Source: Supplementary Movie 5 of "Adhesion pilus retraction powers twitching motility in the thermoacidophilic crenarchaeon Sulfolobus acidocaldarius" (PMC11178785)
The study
The authors film live cells of this heat- and acid-loving archaeon on glass at high temperature (about 75 °C), and use deletion strains to ask what its type IV pili (thin protein filaments on the cell surface) do.

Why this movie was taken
It shows wild-type (parental strain) cells, for comparison with a mutant that makes only adhesion (Aap) pili. In these growth conditions wild-type cells are also expected to make only Aap pili. Surface proteins are labelled non-specifically with Alexa Fluor 568 NHS-ester, which marks both the cell envelope and pili. Single panel, instant structured illumination microscopy (iSIM), shown in inverted grey: darker means more fluorescence. 80 frames. The legend gives one frame every 500 ms (about 40 s in total), but the printed clock runs from 00:00 to 06:35 (labelled 'sec'), which fits 5 s per frame if read as min:s; the true timing is unsure. Scale bar 5 µm.

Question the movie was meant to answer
What do wild-type cells, and any thin filaments visible around them, do over time on the glass?

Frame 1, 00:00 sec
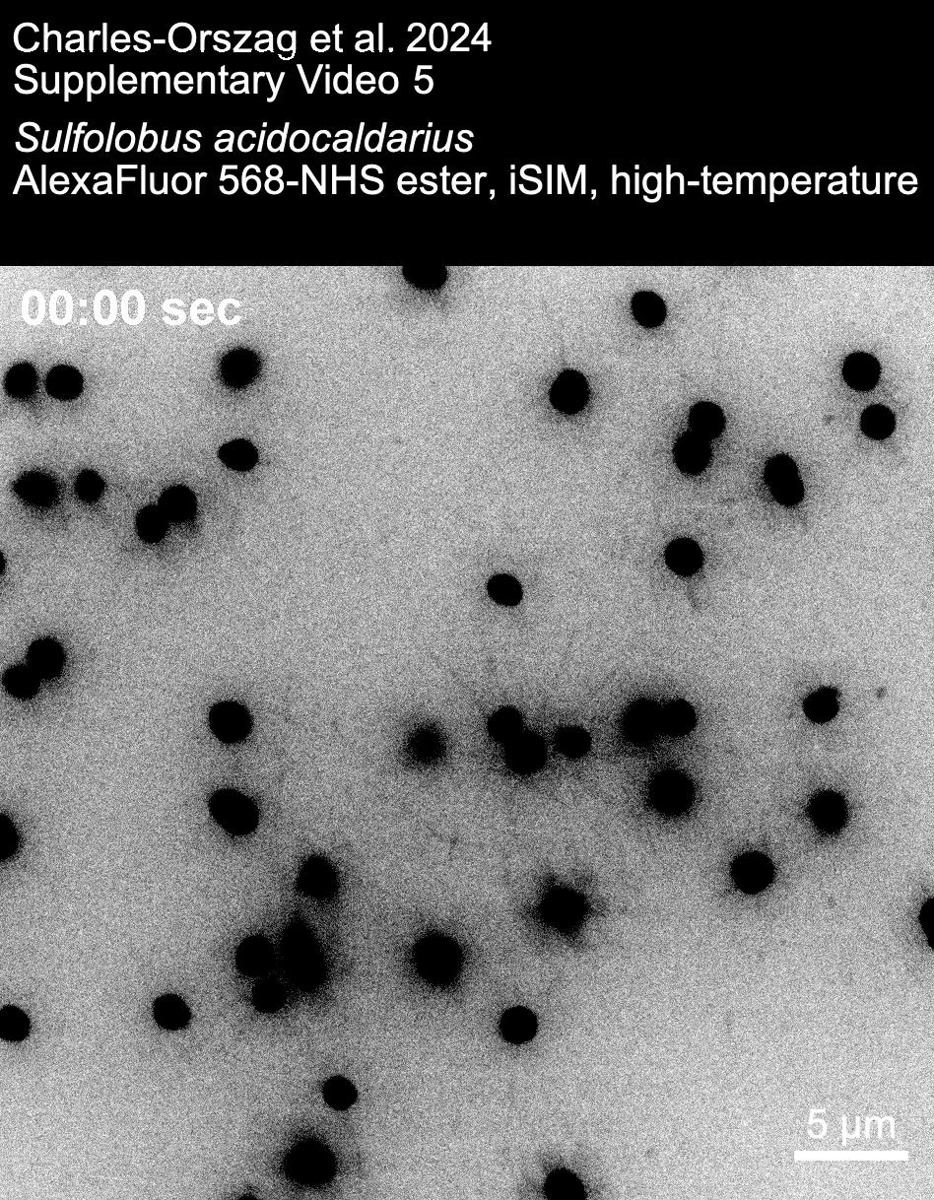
Wild-type *Sulfolobus acidocaldarius* cells are resting on or near hot glass, most of them singly and some as touching pairs or small clusters. Each is an irregular coccus about 1.5-2 µm across, enclosed by a membrane and a glycoprotein S-layer. The NHS-ester dye reacts with exposed amines, so the heavily labelled envelope saturates at this contrast, while a pilus only nanometres wide barely rises above background.

From other work, Aap pili are built from small pilin subunits (AapB) that a cytoplasmic ATPase (AapE) and a membrane platform protein (AapF) probably add at the filament base [PMC11178815]. Bacterial type IV pili often pull cells along by retracting, usually using a dedicated retraction ATPase. Archaea lack an obvious equivalent [PMC11178815], so the movie tests whether wild-type cells stay anchored or move, and whether their filaments change length.

At the start, one isolated cell extends a faint, curved process about 1.5 µm beyond its envelope, another extends a thinner, straighter one, and fine streaks fan out from the central cells. These are probably pili, perhaps bundled, and expected to be Aap, although the dye cannot identify pilus type. Diffuse halos around some cells could be unresolved pili or out-of-focus envelope signal. Touching pairs may be recently divided sisters or chance neighbours. One frame cannot show attachment or movement.

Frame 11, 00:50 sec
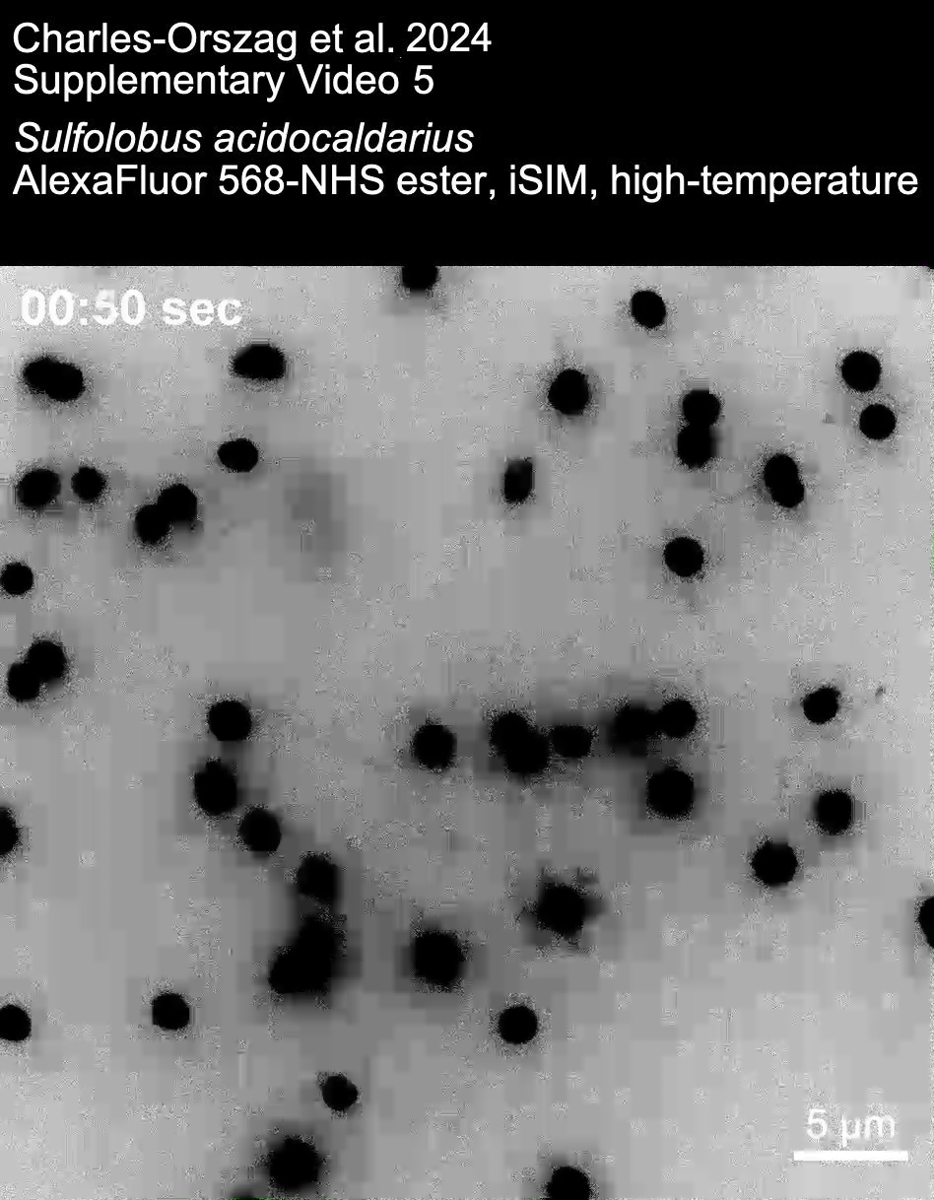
Some wild-type cells are now moving across the glass individually while most neighbours hold position, several of them to within 0.1 µm. One cell appears to leave the lower cluster, pause beside an adjacent cell, then travel on toward another, about 5 µm in all. That second cell shifts slightly too. Two separated cells also came together early on, so contact can form by movement, not only by division.

Unequal, stop-and-go displacement among fixed neighbours rules out stage drift as the cause. It does not rule out a current dragging loosely held cells, because the two longest moves run the same way and blurred cells are stretched along the same axis. Cells tethered by pili that attach, shorten and release could also move this way, but no filament is seen shortening, so Aap retraction is only one candidate motor.

The isolated central cell is gone, and a cell now lies about 5 µm away; it has probably moved there. Brief blurred shapes are probably unattached cells passing by. One cell keeps its short, spiky projections, but compression now hides the fine streaks, so their fading is not evidence of pilus loss.

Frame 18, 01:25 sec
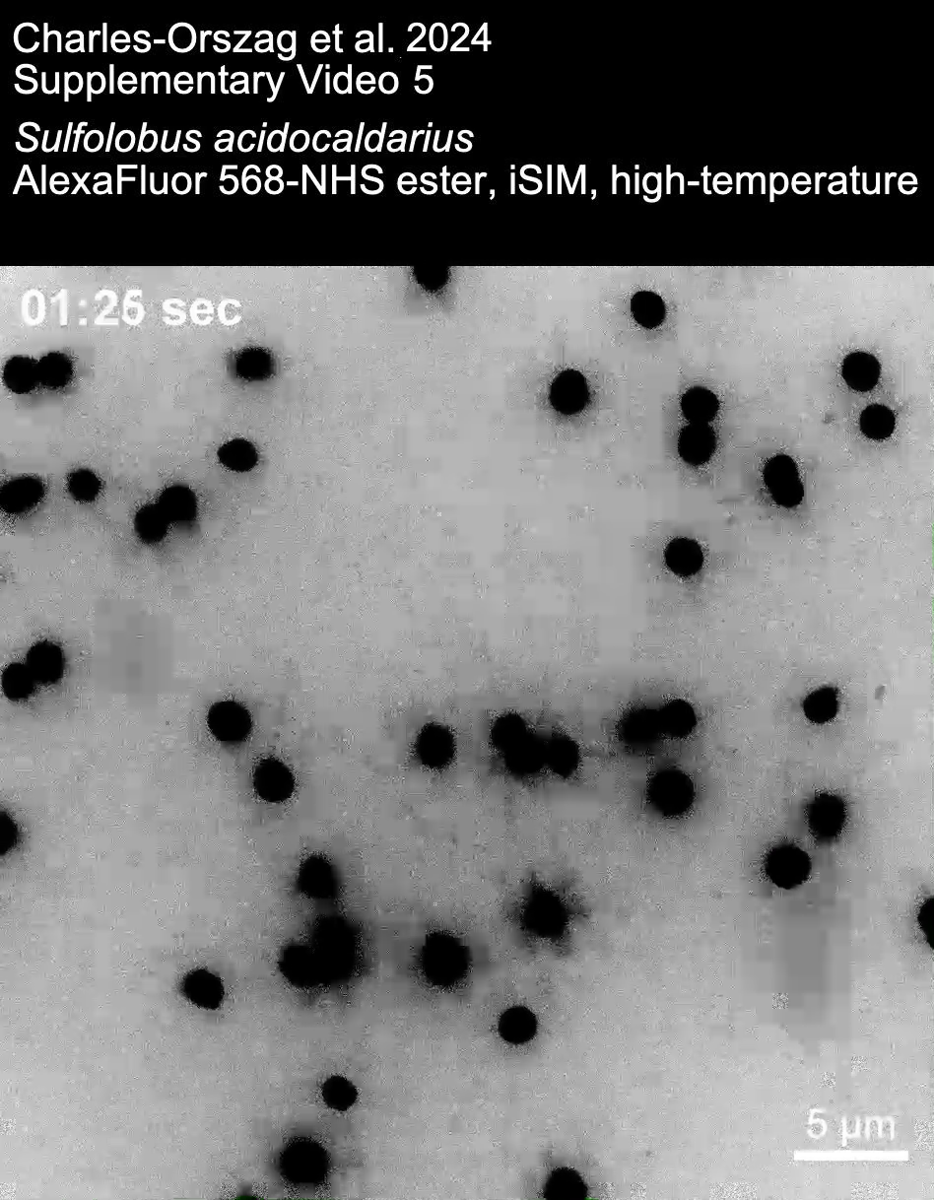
Wild-type cells keep switching between holding on, relocating and apparently letting go. The cell that had travelled up from the lower cluster closes on its neighbour until they touch. By 01:10 that neighbour has probably moved about 3.5 µm from where it was at 00:50, to the far side of an anchored third cell, and 5 s later on the clock it is gone. The anchored cell returns to its exact position. The fast loss suggests the mover's last attachments failed and it entered the liquid; a blurred cell nearby may be the same one.

A lone cell that had been fixed to within 0.1 µm until 01:10 then jumps about 1.5 µm by 01:20, as another cell passes beside it. Pilus shortening could do this, but so could a tug or collision from the passer.

Elsewhere, a large blurred body sweeps over two cells without dislodging them, so their attachment is firm yet allows shifts of roughly half a micrometre. The spiky cell also shifts slightly and keeps its projections. No resolved filament shortens, so retraction remains an inference.

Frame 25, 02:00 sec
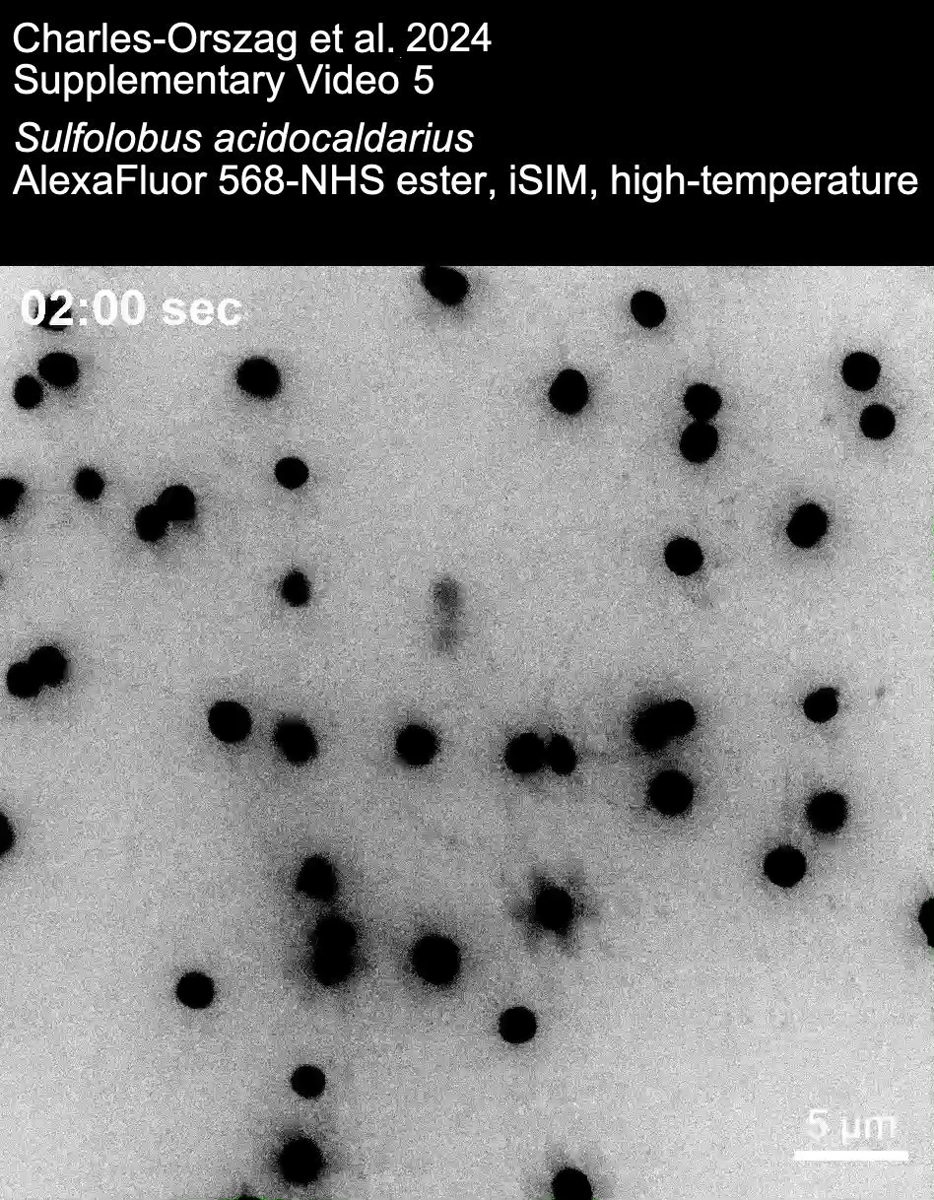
Wild-type cells now show three kinds of movement: rocking in place, short shifts by cells that had been fixed, and rapid excursions. The lone cell that had jumped earlier does not travel on. It rocks sideways by up to about 1.4 µm around its new place, so the jump probably replaced tight attachments with a looser tether.

In the upper left, a cell fixed since the start moves about 2.4 µm away between 01:40 and 01:50, then holds. A touching pair at the right, equally fixed before, slides about 1 µm by 01:55; at 02:00 a single rounded cell lies nearly 2 µm further on, so one member has probably left or is hidden. Pilus shortening or failing tethers could start such moves.

In the lower cluster, the cell on its flank leaves, and at 01:50 a cell sits against the neighbour above. By 01:55 it is gone, with a blurred streak further along the same path, and at 02:00 a sharp cell lies about 11 µm away. If this is one cell, it probably released, moved through liquid and settled again.

In the central row, a cell slips into a gap, touches its neighbours, then disappears. The end cell shifts back by about 1.4 µm, as if still tethered. Fine streaks beside the row are again discernible, consistent with compression having hidden them.

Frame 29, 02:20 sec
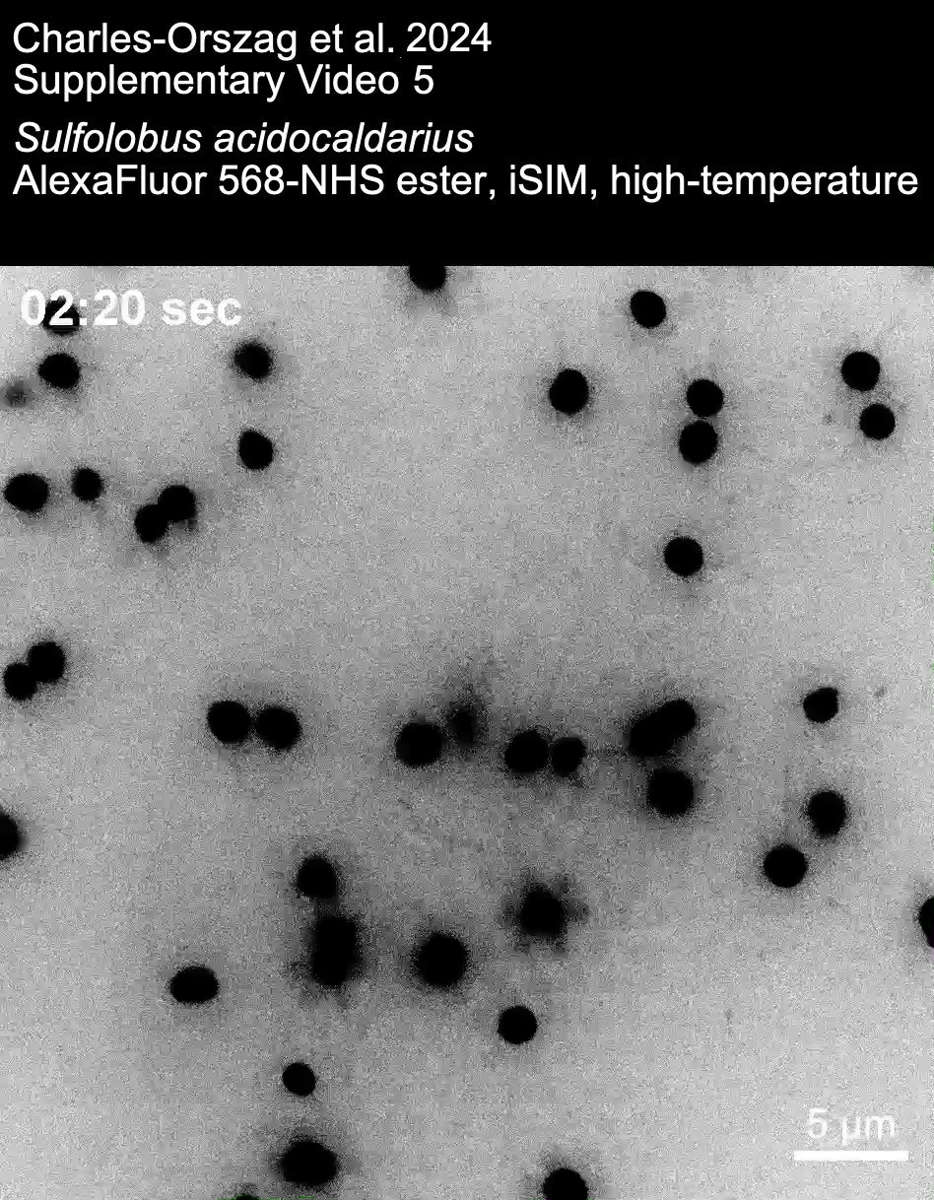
Wild-type cells are still making short jumps, then holding their new positions, and more cells are being lost from the glass. In the upper left, the cell that had moved out by 01:50 is elongated at 02:10, with its narrow end toward where it began. By 02:15 it is round again, nearly 2 µm back and within 1 µm of its original place, and it stays there. It was probably caught moving during the exposure rather than changing shape or dividing. Coming back suggests that a tether to its first site survived; an elastic tether or a shortening pilus could have pulled it.

The left cell of the central row shifts about 1 µm by 02:05 and stays against its neighbour. The middle cell instead swings back and forth by about 1 µm, as if loosely tethered.

Two other cells disappear. One first shifts about 0.7 µm, which suggests its grip was weakening, and at 02:10 a blurred cell about 7 µm further along the drift axis is probably the same cell being carried off. A fine line still spans the gap at the right of the central row, possibly a pilus, but no shortening is resolved.

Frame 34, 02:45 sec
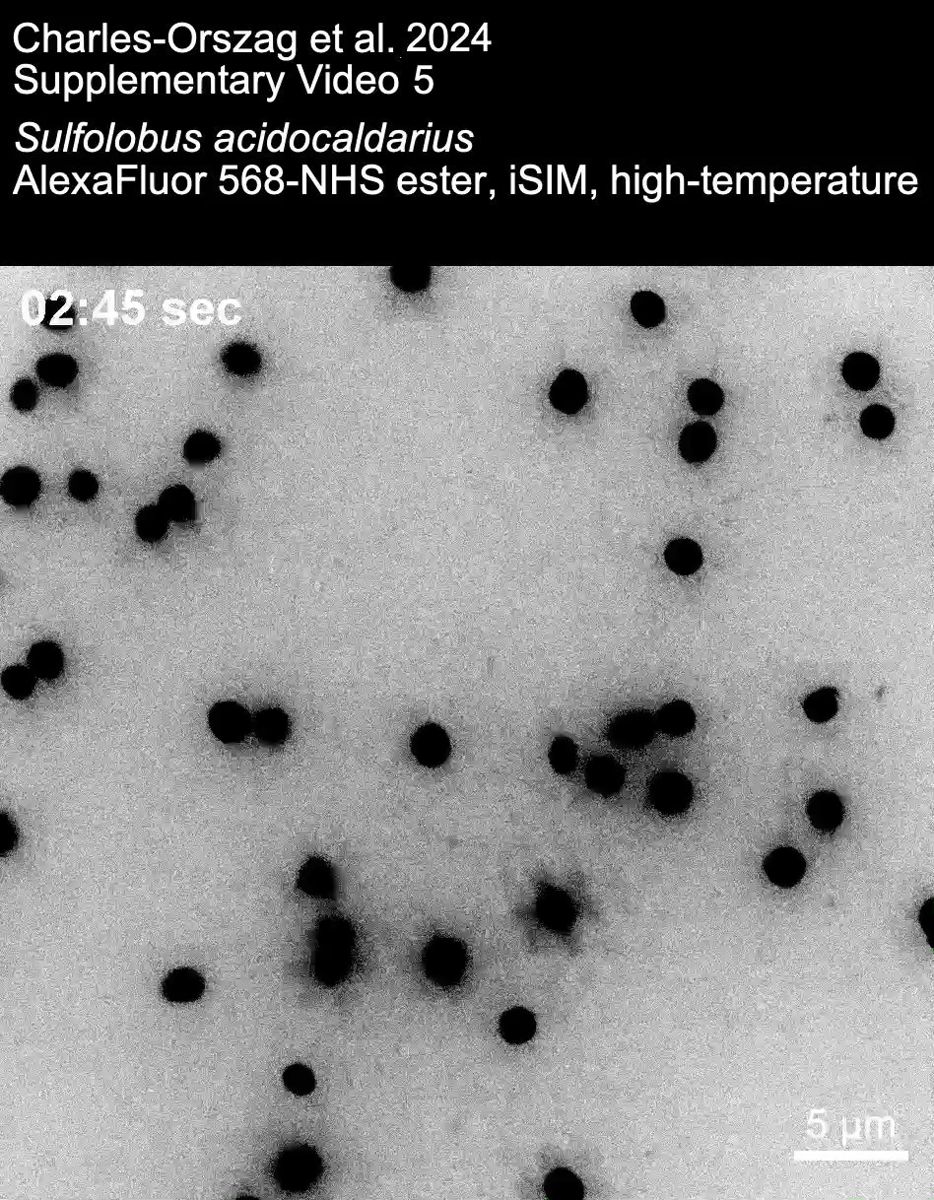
Wild-type cells are still relocating among anchored neighbours, and one makes a stepwise excursion. In the upper left, the cell that had jumped out and back now goes past its original place, moving about 2.4 µm in one direction from 02:30 to 02:45, in successive steps of about 0.7-1 µm, toward a touching pair that stays put. Repeated pilus attachment and shortening could produce such steps, but so could a swing on a long tether, given its earlier return; no pilus is resolved pulling it.

In the central row, the larger cell apparently squeezes past its small, nearly stationary neighbour between 02:30 and 02:45, ending about 3.5 µm away, nearer the right-hand cluster. The fine line that spanned this gap is no longer evident. It could have been a pilus that shortened, but it may also have detached or been masked by the arriving cell.

A blurred cell beside the row probably becomes the elongated body that crosses the open glass, slows, appears round at 02:35 and vanishes. Its elongation is probably motion during exposure, and transport by liquid remains possible. The spiky cell shifts slightly, still bearing projections.

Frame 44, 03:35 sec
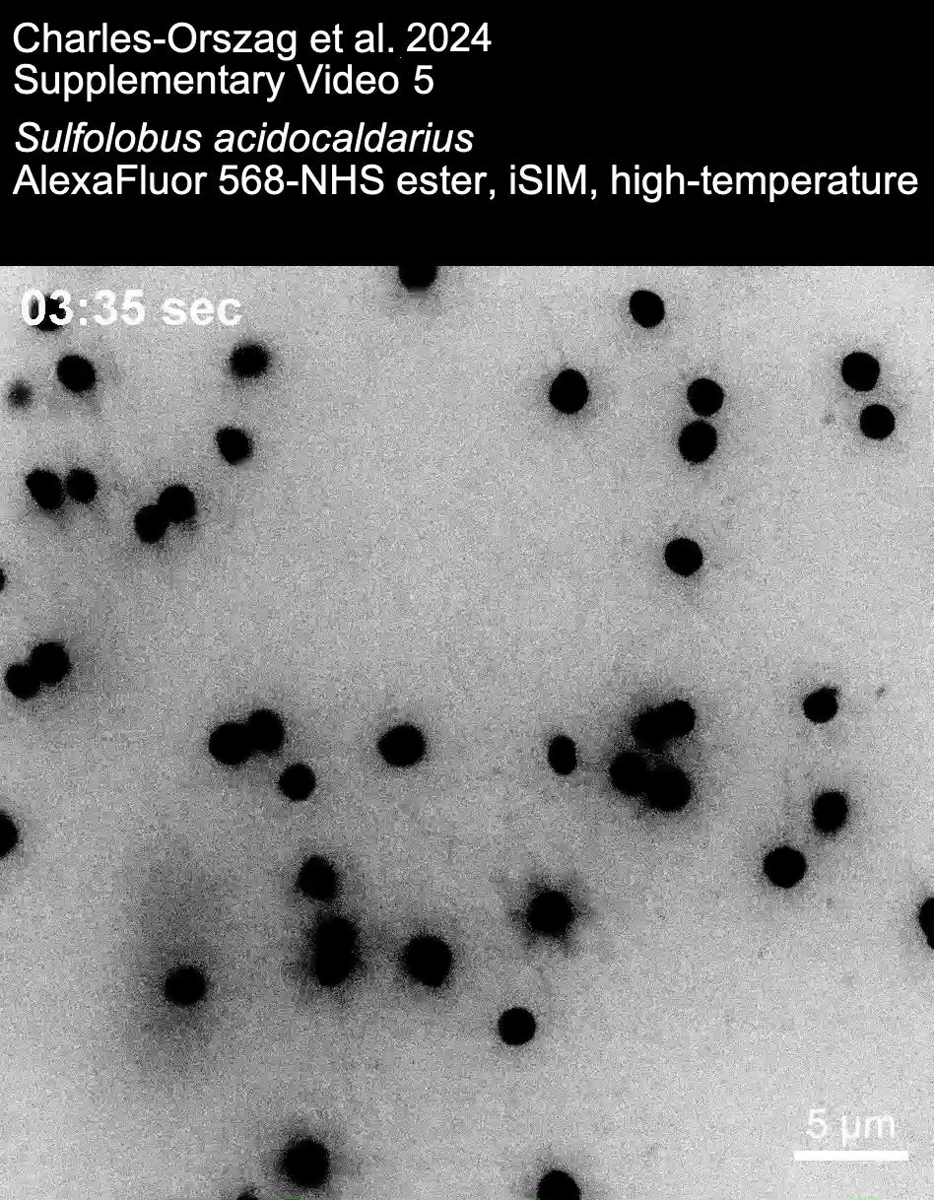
Wild-type cells keep exchanging one hold for another, and one now makes the longest run so far. The small cell below the lower cluster barely moves until 03:10. By 03:20 a cell flanks the cluster, by 03:25 it is higher on the same side, and by 03:35 it lies under the central pair. If this is one cell, it covered about 13 µm past neighbours that stayed put. Serial pilus attachment and shortening could drive this, but blurred, unattached cells streak along a similar axis, so liquid drift remains possible.

The upper-left cell that had probably run toward the touching pair moves back about 1.5 µm, weakening the case for one-way pulling and suggesting opposing tethers. Another cell there moves about 1 µm into contact with its neighbour late on. At the edge, a small cell blurs, sharpens and blurs again, probably bobbing on a loose tether. The central pair separates slightly, then touches again at a new angle. No filament visibly shortens.

